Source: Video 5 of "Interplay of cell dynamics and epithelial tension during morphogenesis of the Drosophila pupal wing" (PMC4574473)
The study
The authors film the wing epithelium of living Drosophila pupae, track most of its cells, and combine this with laser cuts, a dumpy mutant and a mechanical model to ask how cell behaviours and tissue stresses relate to wing shape.

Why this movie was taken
It is an unperturbed wild-type wing, an example of the recordings used for cell segmentation and tracking. All cells express E-Cadherin:GFP (greyscale), which marks the apical adherens junctions and so outlines each cell. Single panel: the dorsal cell layer, spinning-disk imaging at 25°C with a 63x lens, each frame a projection of z-stacks stitched from overlapping tiles, one about every 5 min. The printed clock (hours after puparium formation, hAPF) runs from 15.0 to 31.9. By the paper's axis convention distal is right and anterior is up, with the hinge on the proximal (left) side of the wing blade. Sensory organs, longitudinal veins and the hinge-blade interface serve as landmarks. No scale bar.

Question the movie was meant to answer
How do the shape of the wing and the size, shape and arrangement of its cells change, if at all, over this period, and where?

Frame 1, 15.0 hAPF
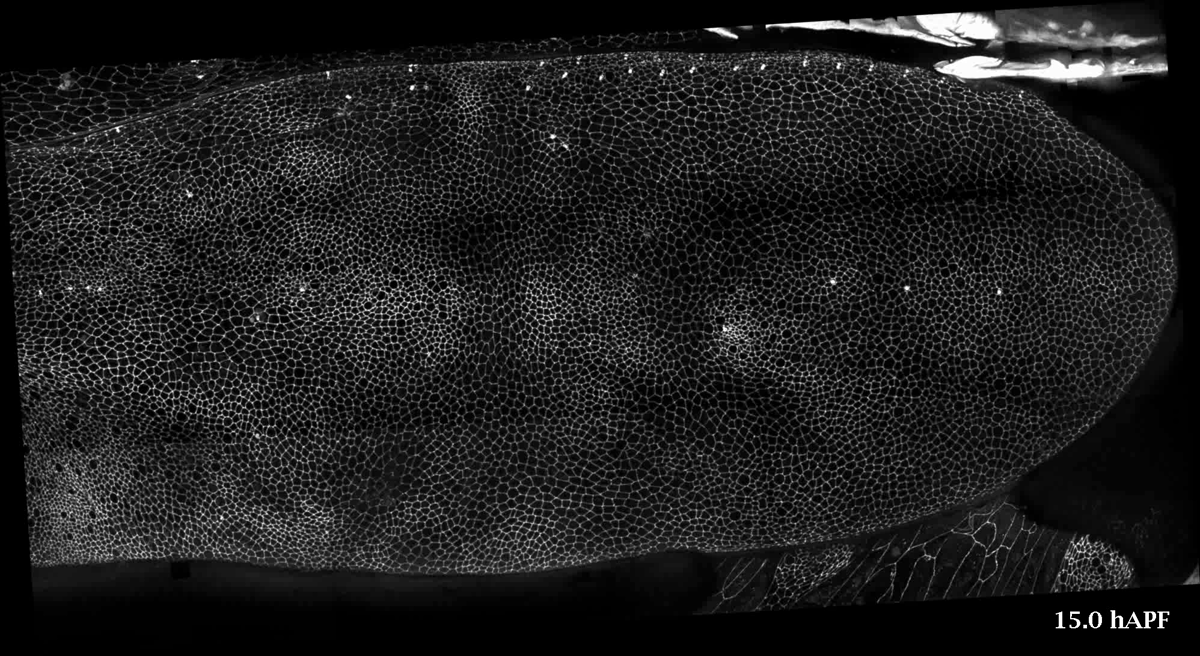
The dorsal wing epithelium is a single sheet of cells joined at their apices by E-Cadherin junctions, which transmit actomyosin tension from cell to cell. Tissue shape can change only as its cells change area or shape, divide, exchange neighbours or are extruded. Other work, including this study, shows that the hinge contracts during these hours while the extracellular matrix protein Dumpy tethers the blade margin to the overlying cuticle. Pulling against that anchorage puts the blade under proximal-distal tension. This unperturbed wing shows what the cells do when both hinge and tethers are intact.

At 15.0 hAPF the blade is still broad and bluntly rounded distally. Most of its cells are irregular polygons of mixed size, without the uniform hexagonal packing known from later stages. Apical area varies regionally: posterior-proximal cells are small and crowded, while those around them are larger. Scattered among the small cells are conspicuously large, round outlines, probably cells rounding up for mitosis, though one frame cannot prove it. Sensory organ cells, rich in E-Cadherin, already line the anterior margin and dot the midwing, providing landmarks for following tissue flow. Veins are not yet sharply distinct. Contraction and flow cannot be judged from one time point.

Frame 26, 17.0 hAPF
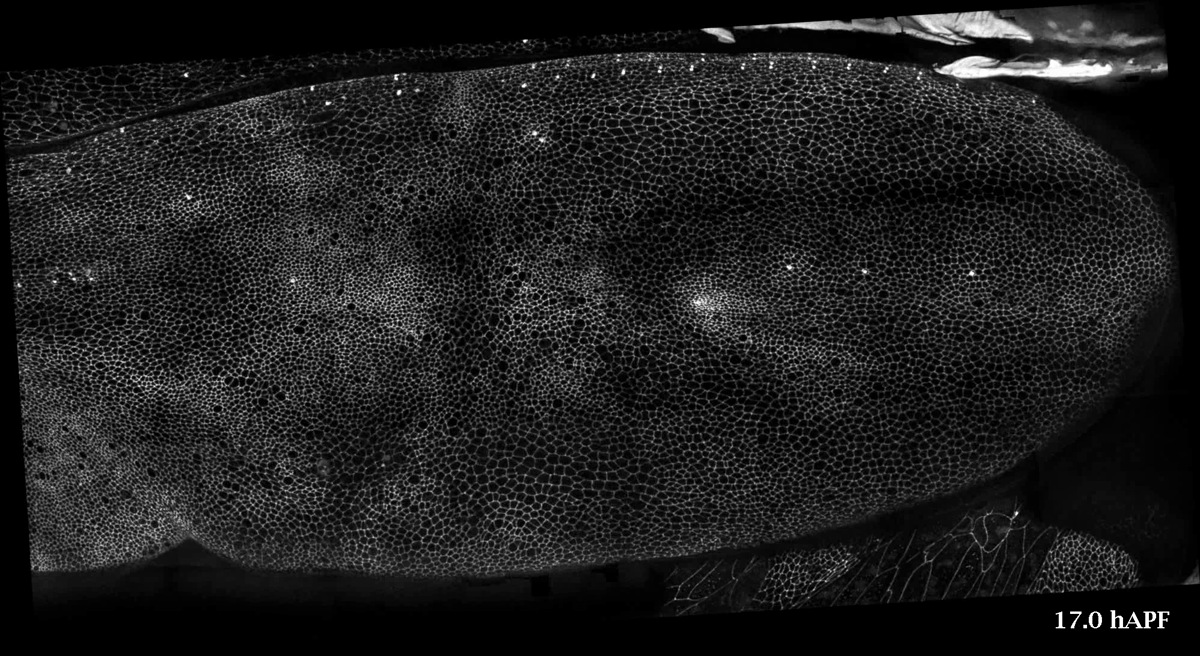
The proximal wing is now both dividing and contracting, and the distal blade is beginning to stretch. Large, round cells became numerous first among the crowded posterior-proximal cells, then in the neighbouring larger-celled territory. They peaked there near 16 hAPF and had thinned by 17.0, leaving many more, smaller cells. This supports the earlier reading of the round outlines as mitotic: other work finds that wing cells leave a G2 arrest for a final division between about 12 and 24 hAPF (PMC5155522), and here that release is probably regional. Rounded cells are now most frequent in the distal hinge and proximal blade, and rarer distally.

Division alone need not shrink tissue, yet the posterior hinge margin has buckled into a notch, as expected if the hinge is contracting. The midwing sensory organs have moved proximally while the distal tip shifted much less. The tissue between the distalmost organ and the tip has lengthened by about 14%, whereas hinge tissue has shortened. Distal blade cells, with no preferred axis at 15.0, now mostly point proximal-distally although they are only slightly elongated. This fits hinge pull against an anchored margin, though tension is not measured here.

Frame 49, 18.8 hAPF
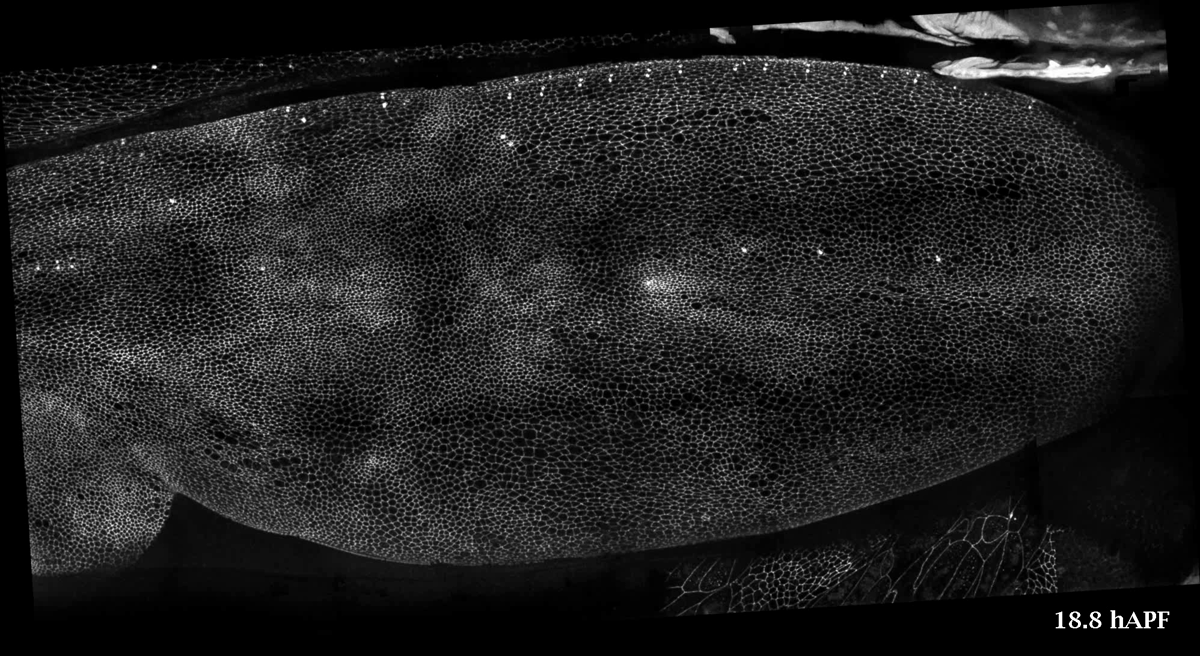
The division wave has passed from the proximal blade into the distal, anterior and posterior blade. Rounded cells crowded the proximal blade between about 17.0 and 17.8 hAPF, but few remain there, leaving a finer mosaic of cells. They are now scattered through the larger-celled distal territories, some in proximal-distal rows between the future veins. Each region thus seems to divide in its own brief window, probably set by regional release from G2.

The hinge keeps contracting: the posterior hinge notch has deepened into a sharp cleft. Midwing sensory organs have moved further proximally, the distalmost less than those behind it and the tip hardly at all, so the distal blade is still lengthening. More proximal landmarks also lagged, so the tissue between them and the midwing has shortened.

The blade has narrowed slightly, and distal blade cells, formerly roundish polygons, now have a typical length-to-width ratio near 1.7 with their long axes proximal-distal. Cell stretching is therefore the main visible way the tissue takes up the strain. Neighbour exchange probably does not help yet: other work finds exchanges at 16-18 hAPF oriented across the wing, from anterior to posterior (PMC7617321), which would oppose lengthening.

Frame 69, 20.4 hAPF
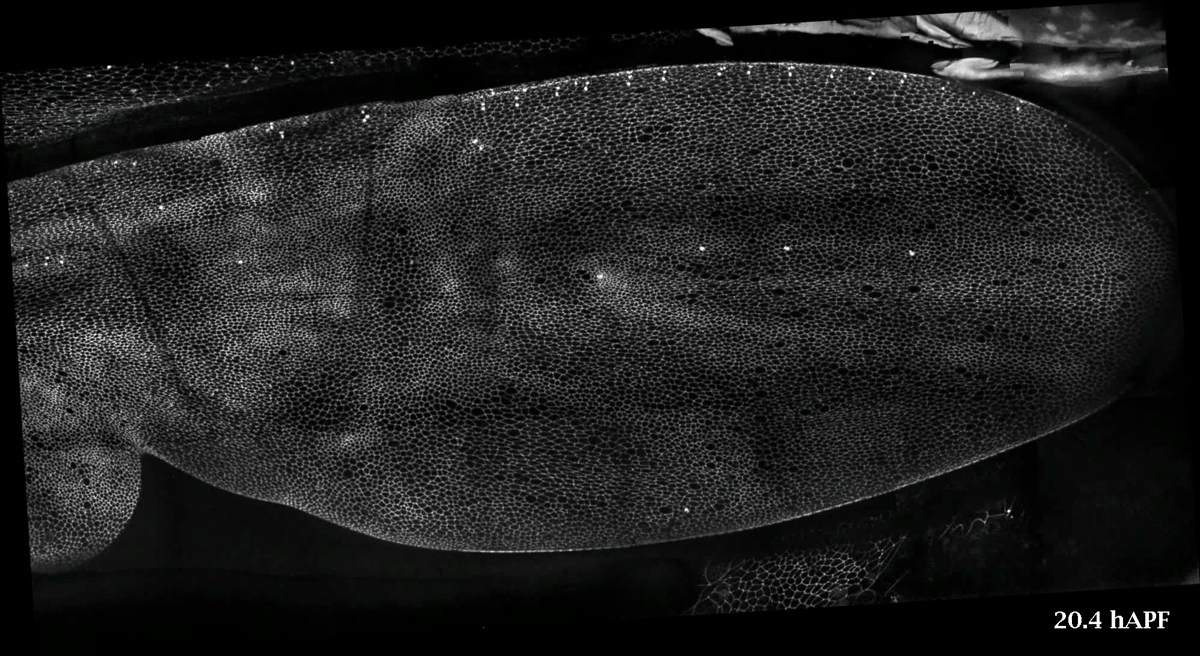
The division wave is ending in the distal blade while hinge contraction continues at a steady pace. The band of rounded cells near the posterior cleft was largely replaced by small cells by about 19.6 hAPF. The large-celled anterior-distal territory has also become a finer mosaic. By 20.4 hAPF rounded cells are sparse in the distal blade, mostly in short rows between the distal veins. They are commoner in the posterior hinge lobe and the posterior-proximal blade.

The midwing sensory organs keep moving proximally, the proximal ones of the row furthest, so their spacing has grown by about 8% while the tip hardly moved. Between them and the hinge the tissue has shortened again, and the cleft has moved proximally and anteriorly. The blade is slightly narrower. This stretch continues as divisions wane, so division is probably not its main driver. Blade cells carry it by stretching: their length-to-width ratio has risen to nearly 2 in the anterior-distal blade, almost all aligned proximal-distally. The authors' tracking of this same wing shows neighbour exchanges still oriented mainly across the wing, so rearrangement has not yet begun to relieve the cells.

An oblique dark line now crosses the hinge, possibly a fold formed by contraction, though a shadow from overlying cuticle could look similar.

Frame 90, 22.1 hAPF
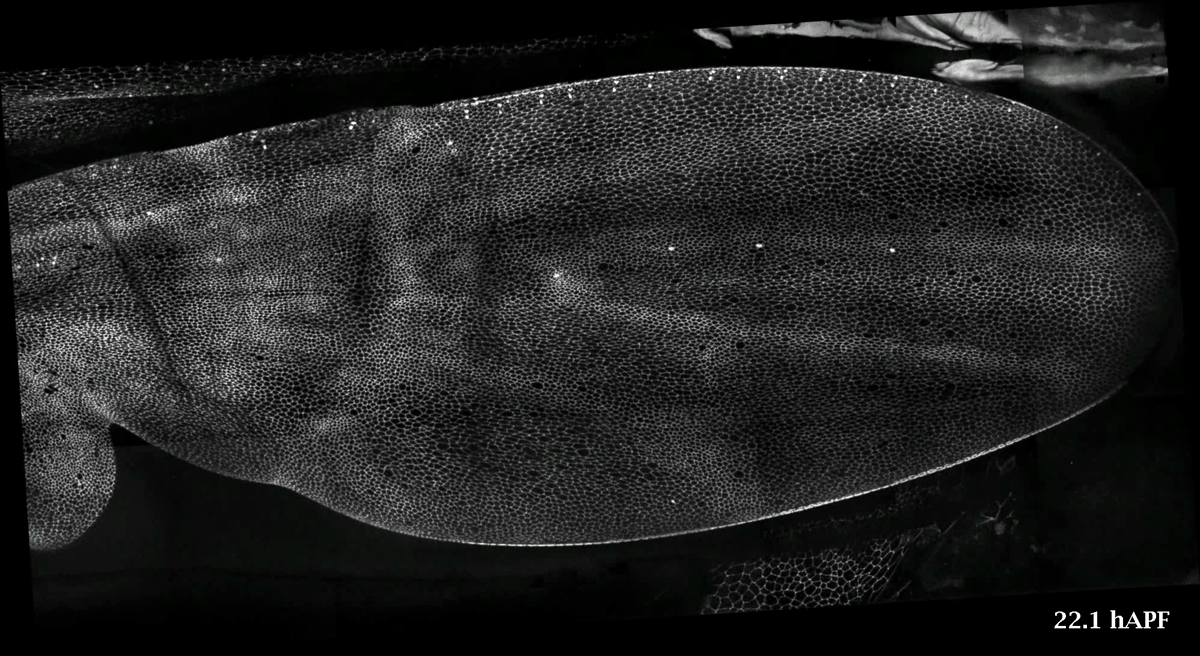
Blade cells have reached their greatest stretch and are beginning to rearrange instead. Their length-to-width ratio, about 1.8-2.0 in the distal blade, no longer rises, although the blade keeps lengthening. Another study puts peak elongation in earlier wings at 22.9 hAPF (PMC10843330). The authors' tracking of this same wing shows neighbour exchanges turning from across the wing to proximal-distal near 21 hAPF, so exchange now adds to lengthening.

The proximal midwing sensory organs again moved furthest toward the hinge, widening their spacing by roughly 5-10%. The tip stayed nearly fixed and the blade narrowed slightly. Hinge landmarks moved less, so the tissue between them and the midwing shortened. Hinge pull remains the likelier driver, because divisions are now rare in the anterior and distal blade. Many rounded cells did appear late between L5 and the posterior margin, and some persist there and near the hinge cleft, so these regions divide last.

Within the hinge, two patches of larger cells shrank while moving proximally, probably by apical contraction. The oblique line stayed in place while hinge cells moved beneath it, so it is more likely a shadow from above than a fold.

A narrow, E-Cadherin-richer stripe, probably vein L4, now stands out, suggesting that vein cells are becoming smaller or more densely packed than their intervein neighbours.

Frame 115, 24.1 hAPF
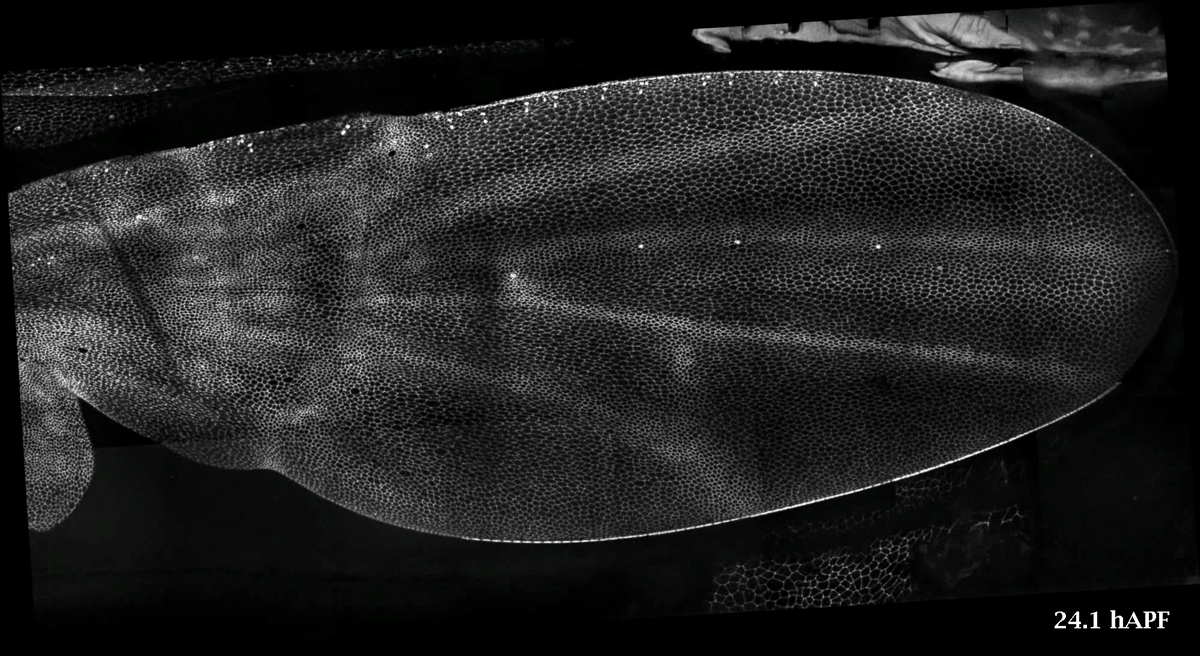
The hinge is still contracting and drawing blade tissue proximally, but blade cells now relax while their tissue lengthens. The midwing sensory organs again move toward the hinge in a graded way, the proximal one about three times as far as the distalmost. Their spacing grows by about 8% while the tip stays put and the blade narrows slightly. Over the same interval the length-to-width ratio of distal cells falls from about 1.8-2.0 to 1.7-1.8. The last cluster of rounded cells, between L5 and the posterior margin, thins out by about 23.6 hAPF, and those in the proximal hinge are now rare. Tissue that lengthens while its cells become rounder, with almost no division, must be exchanging neighbours along the wing axis. The authors' tracking of this same wing shows exchanges oriented that way.

More proximal hinge landmarks move less than those distal to them, so the hinge shortens, and the hinge cleft advances proximally.

Besides L4, stripes along L3, L5 and an anterior vein, probably L2, now stand out, with a short patch probably marking the posterior crossvein. Vein cells are probably constricting or packing apically.

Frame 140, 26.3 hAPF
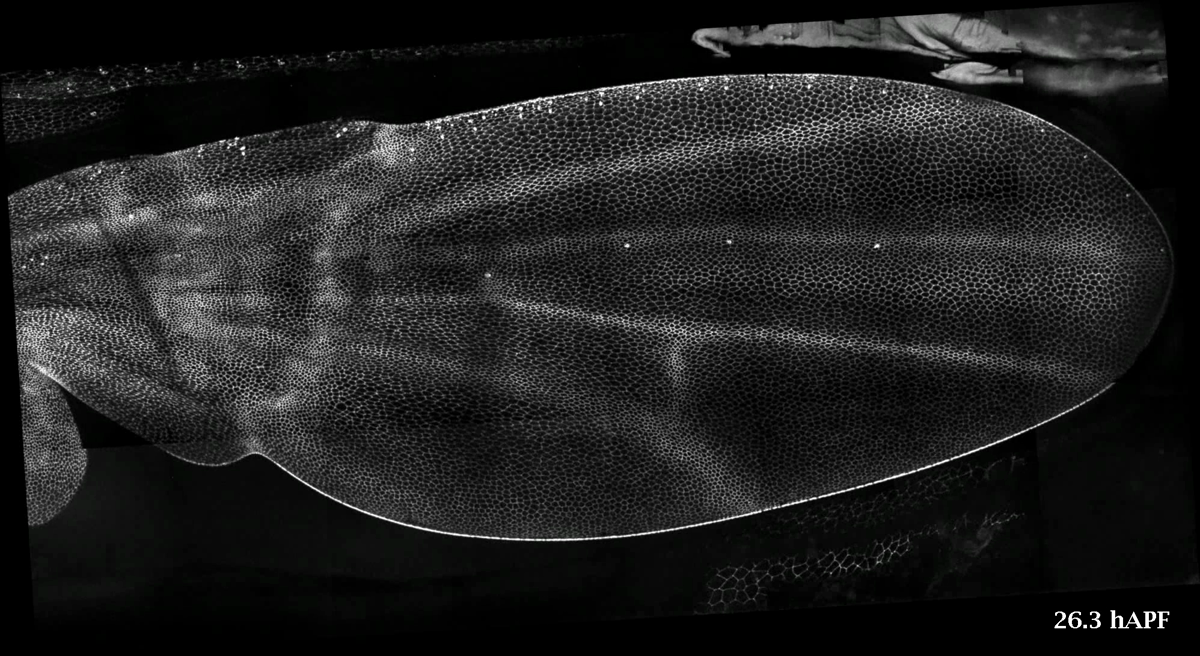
The hinge is still contracting, but its pull on the blade has eased markedly. The proximal midwing sensory organ moves hingeward at about half its earlier speed, and the distalmost barely moves, so the tissue between it and the tip has stopped lengthening. The organs' spacing grows by about 6%, against 8% before. The tip stays nearly fixed and the blade narrows by about 1%. Rounded cells are essentially absent. Distal cells have become clearly more compact, their length-to-width ratio falling from about 1.7-1.8 to about 1.5. The blade keeps its lengthened shape while its cells round up, so neighbour exchange along the wing axis is converting cell stretch into lasting tissue shape.

At the hinge-blade interface, a faint border sharpens into a continuous E-Cadherin-rich band of small cells. It moves proximally further than the larger-celled hinge patch, so tissue between them shortens and the patch narrows. The band also outpaces the midwing organs, so the proximal blade, which had been shortening, now lengthens by about 4%. At the band's posterior end a shallow dip in the margin deepens into a notch, separate from the older cleft within the hinge. Contraction is probably now strong along this boundary.

Vein patterning progresses: the posterior crossvein narrows from a diffuse patch into a stripe tapering from L4 to L5, consistent with cells along it narrowing apically.

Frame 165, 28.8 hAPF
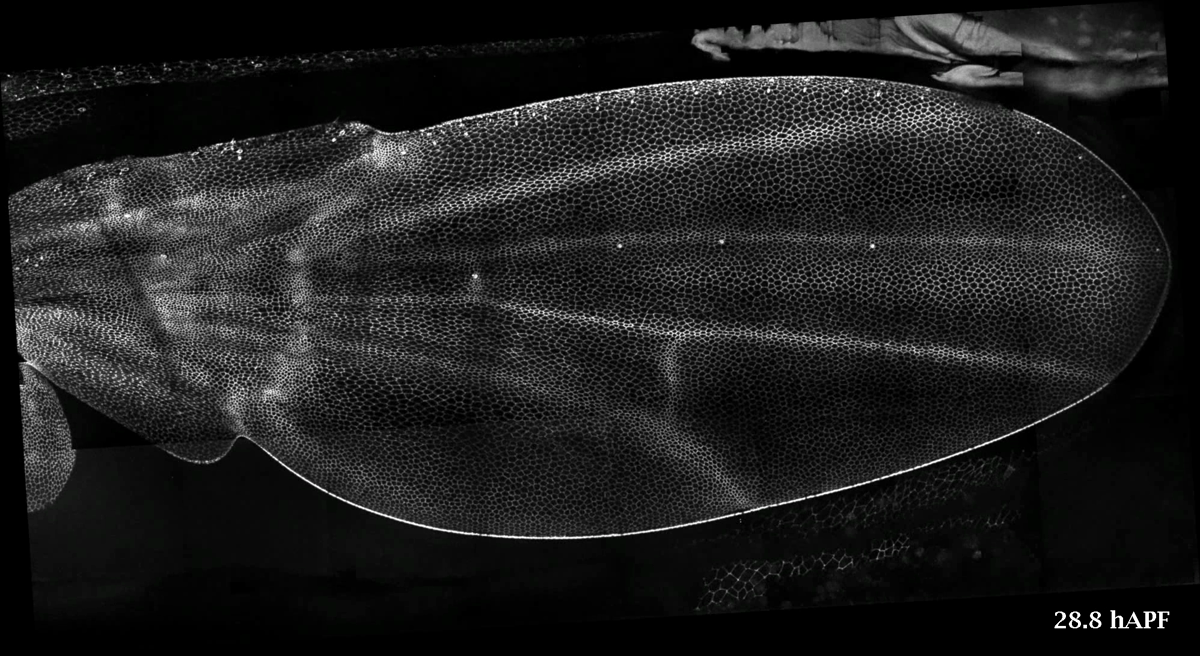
The tissue flow is running down: the hinge still contracts, but it now barely stretches the distal blade. The midwing sensory organs drift only slightly hingeward, widening their spacing by about 2%, against 6% before, while the tip stays fixed and the blade narrows by about 1%. Blade cells meanwhile finish most of their relaxation, their length-to-width ratio falling from about 1.5 to 1.4, so neighbour exchange probably continues as the flow fades. Balancing of hinge pull by the anchored blade could explain the slowdown, as could weakening hinge contractility; only force measurements would separate them.

The interface band remains the most active region. It moves proximally further than the sensory organs, faster in the first half of the interval than the second, so the proximal blade lengthens by nearly a tenth. Proximal to it, the larger-celled hinge patch narrows again. The band itself becomes narrower and straighter, consistent with its small cells constricting or packing together.

Vein refinement continues as flow fades: L4 and the posterior crossvein look sharper, and a short E-Cadherin-rich stripe beside the proximal sensory organ is probably the anterior crossvein.

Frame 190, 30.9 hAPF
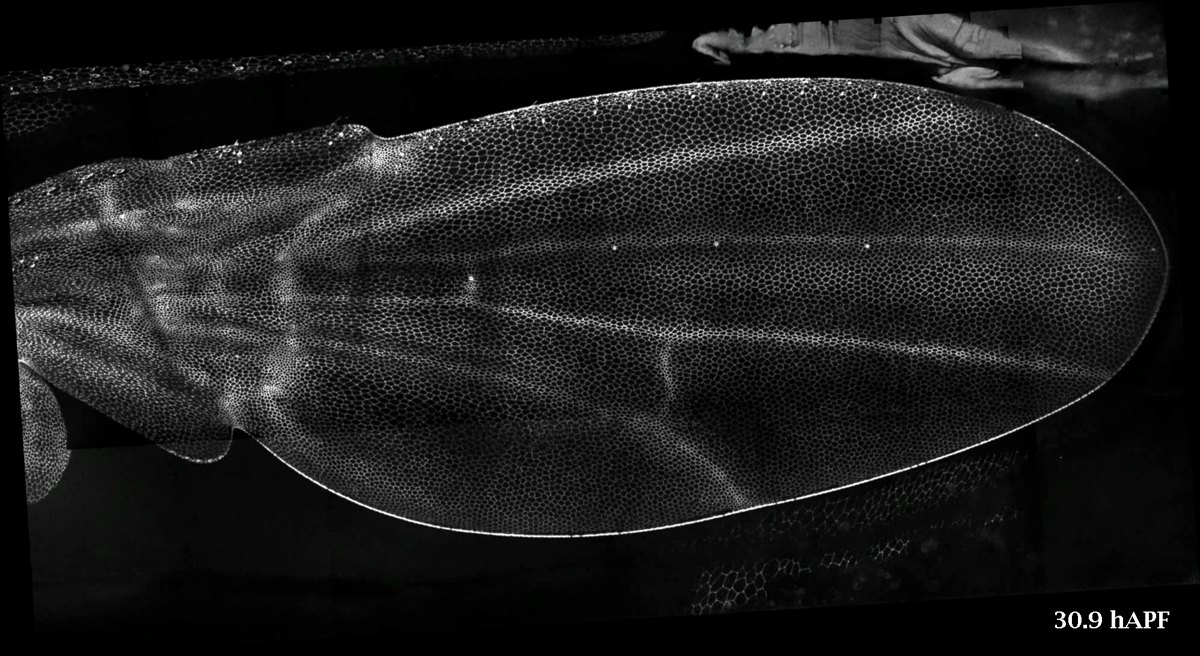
The main blade has essentially stopped stretching, while the last deformation is confined to the hinge-blade interface. All four midwing sensory organs shifted hingeward by nearly the same small amount, so their spacing held constant, against about 2% growth before. The overlying cuticle did not move with them, so this is probably a residual slide of the blade as a unit. The margin outline is almost unchanged, and blade width changed by less than 1%.

The E-Cadherin-rich interface band still moved roughly twice as far as the organs, most clearly in its anterior half, lengthening the proximal blade by a few percent. Tissue between the band and the hinge shortened slightly, and the band narrowed, so its small cells are probably still constricting or packing together.

This fits a near balance between hinge pull and the anchored blade, although tension may instead have faded. Blade cells are compact and evenly packed without mitotic rounding, their length-to-width ratio now steady near 1.4, so the lengthened shape is not being held by strong cell elongation. The neighbour exchange inferred earlier could have made it permanent. Proximal L5 now reads as a more continuous stripe.

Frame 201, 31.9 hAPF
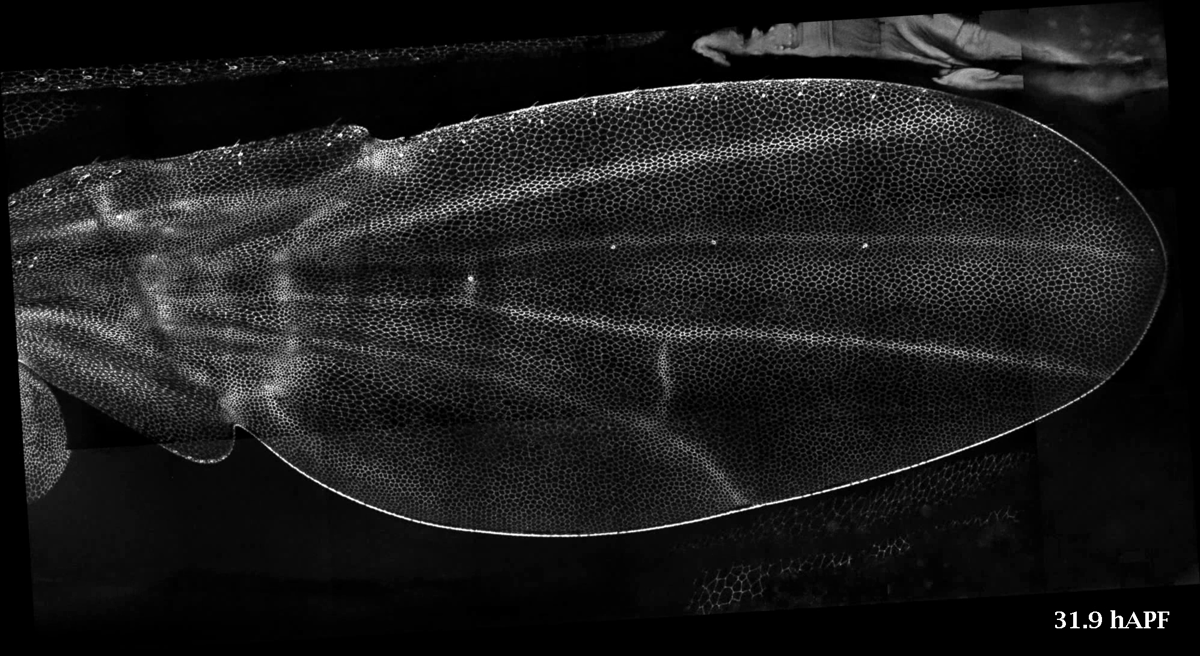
The wing has now almost stopped deforming, even at the interface. The E-Cadherin-rich band, the last active region, keeps nearly the same distance from the proximal midwing sensory organ. The organs' spacing, blade width, interface notch and tip are also unchanged, apart from shifts small enough to be drift. Cell outlines alone cannot say whether tension has dissipated or remains balanced by the margin anchorage.

Differentiation continues on this stable sheet. Fine projections along the anterior margin, few at 30.9 hAPF, are now more numerous and clearer beside the sensory organ cells. They are probably bristles beginning to elongate, a process known from other work to start near this age.

Over the whole movie the blade has become longer and narrower and the hinge shorter, with regional division waves leaving smaller, evenly packed cells. Blade cells stretched along the wing until about 22 hAPF, then became compact again while the blade kept its new length. Neighbour exchange, not directly followed here, therefore probably made much of the shape change permanent.

